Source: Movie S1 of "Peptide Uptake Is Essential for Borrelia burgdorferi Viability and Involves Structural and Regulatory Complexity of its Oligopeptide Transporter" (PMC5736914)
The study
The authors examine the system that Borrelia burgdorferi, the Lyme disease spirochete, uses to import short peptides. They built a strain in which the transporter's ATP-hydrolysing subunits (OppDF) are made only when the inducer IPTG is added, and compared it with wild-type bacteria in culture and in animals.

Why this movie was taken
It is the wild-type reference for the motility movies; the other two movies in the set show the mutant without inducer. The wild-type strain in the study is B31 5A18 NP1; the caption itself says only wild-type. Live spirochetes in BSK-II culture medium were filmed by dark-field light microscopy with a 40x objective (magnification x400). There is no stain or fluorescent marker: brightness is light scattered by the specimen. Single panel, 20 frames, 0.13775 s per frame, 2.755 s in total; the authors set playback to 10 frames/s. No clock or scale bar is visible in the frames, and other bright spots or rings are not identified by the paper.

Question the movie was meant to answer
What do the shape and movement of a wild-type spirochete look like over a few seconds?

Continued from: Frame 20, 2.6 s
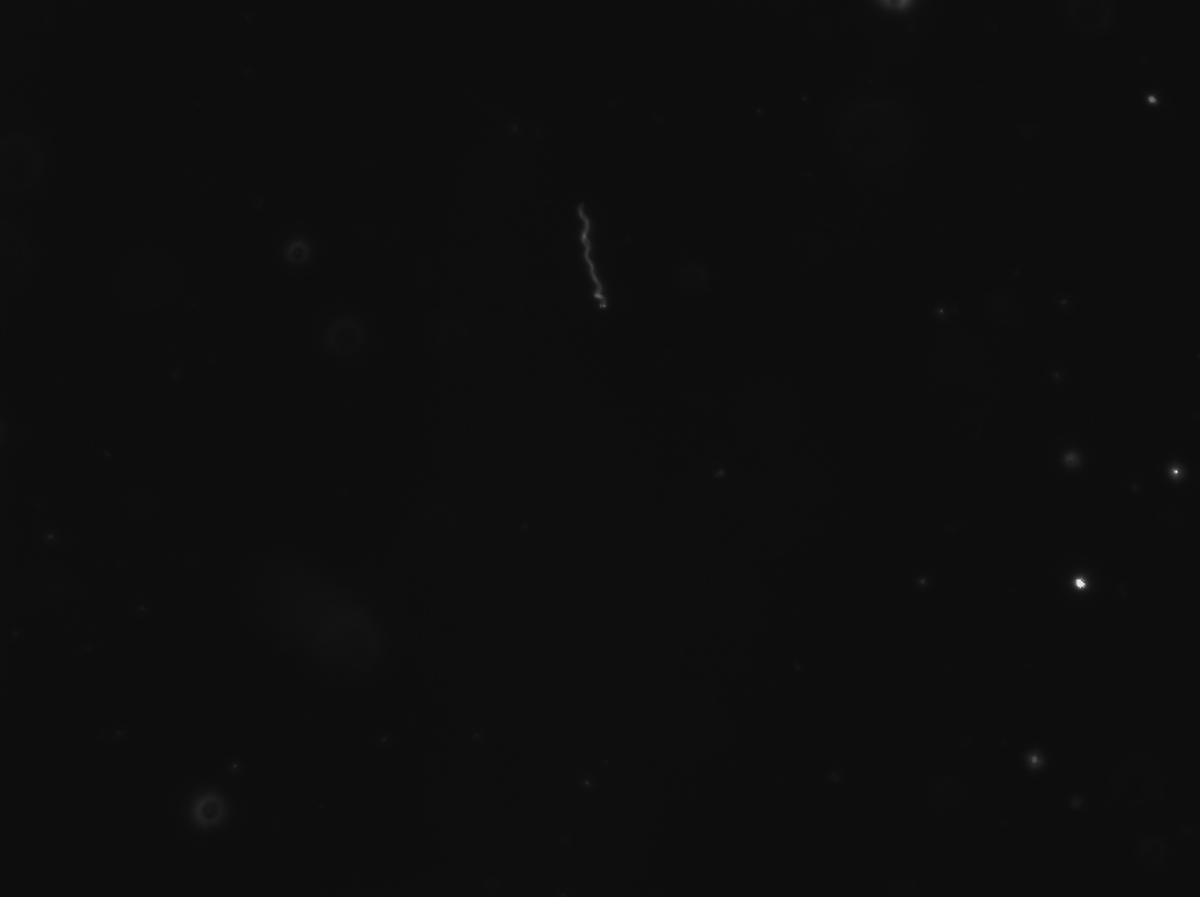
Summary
The wild-type spirochete swims with flagella enclosed in its periplasm. In other work, their rotation bends the cell cylinder into a travelling wave. Bundles turning in opposite senses give runs, bundles turning in the same sense give flexes, and switching both gives reversals (PMC5318424).

From 0.0 to 0.8 s the cell ran along its axis, covering about a quarter of a body length, with its leading pole stalling at the end. From 1.0 to 1.2 s it bent in place and shortened by about 30%, then re-extended by 1.4 s. It then reversed and crept back the way it had come, and by 2.6 s lay close to its starting position.

Free particles share only part of this movement. They drifted along with the first run by about a sixth of its distance, and on average moved the other way from 1.2 to 1.5 s as the cell began its return. After 1.9 s they drifted with the cell, so the end of the return is the least certain. During the return, the wave probably slowed briefly at 2.2 and 2.6 s.

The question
The movie answers partly. A wild-type cell is a single slender, flexible filament. It looks like a narrow band while its wave beats fast (0.0, 1.5 and 1.9 s), and like a sharp line with resolved bends when the beat probably slows (1.0–1.2, 2.2 and 2.6 s). Its movement is a short run, a flex and a slower return, best shown by comparing 0.0, 0.8, 1.5 and 2.6 s.

Shape is answered better than movement. Wave direction and frequency are not resolved, and one cell cannot show the normal range. There is no scale bar, but successive bends lie about a fifth of a body length apart. If that is the published wavelength of about 2.8 µm (PMC7225975), the cell is about 14 µm long, its run about 3–4 µm/s and its return about 2 µm/s. The first is near the 4.25 µm/s reported in culture (PMC2408724). OppDF's role needs the mutant movies, where the starved cells are several times longer at the same frame size.

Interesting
1. The loop or hook is at the trailing pole in both directions: one pole from 0.3 to 0.8 s, the opposite pole from 1.4 s on. The exchange took place as the flex ended. In *Leptospira* the trailing end is likewise hooked, and the ends change shape when the cell reverses (PMC7225975), so end shape may follow the local motors' rotation rather than a fixed cell polarity. I am fairly sure of the exchange, less of the cause, as *Borrelia* flagella and body wave differ. High-speed imaging of cells with one pole marked, including *cheA2* mutants that fail to reverse (PMC10703414), would test it.

2. The wave alternates between smeared and sharp during the return, so the motors may hesitate without a full flex. Confidence is low: a chance wave phase could look the same, and the body also showed resolved waves at 0.3 s while the first run continued unslowed. Filming at several hundred frames per second with short exposures would separate these.

3. The cell reversed with its axis turned only a few degrees, nearly retracing its path. Brief flexes may reorient this long cell little, leaving Brownian turning or longer flexes to do so. Confidence is low from one event. Tracking many cells in three dimensions could relate flex duration to turning angle, in liquid and in viscous gel.

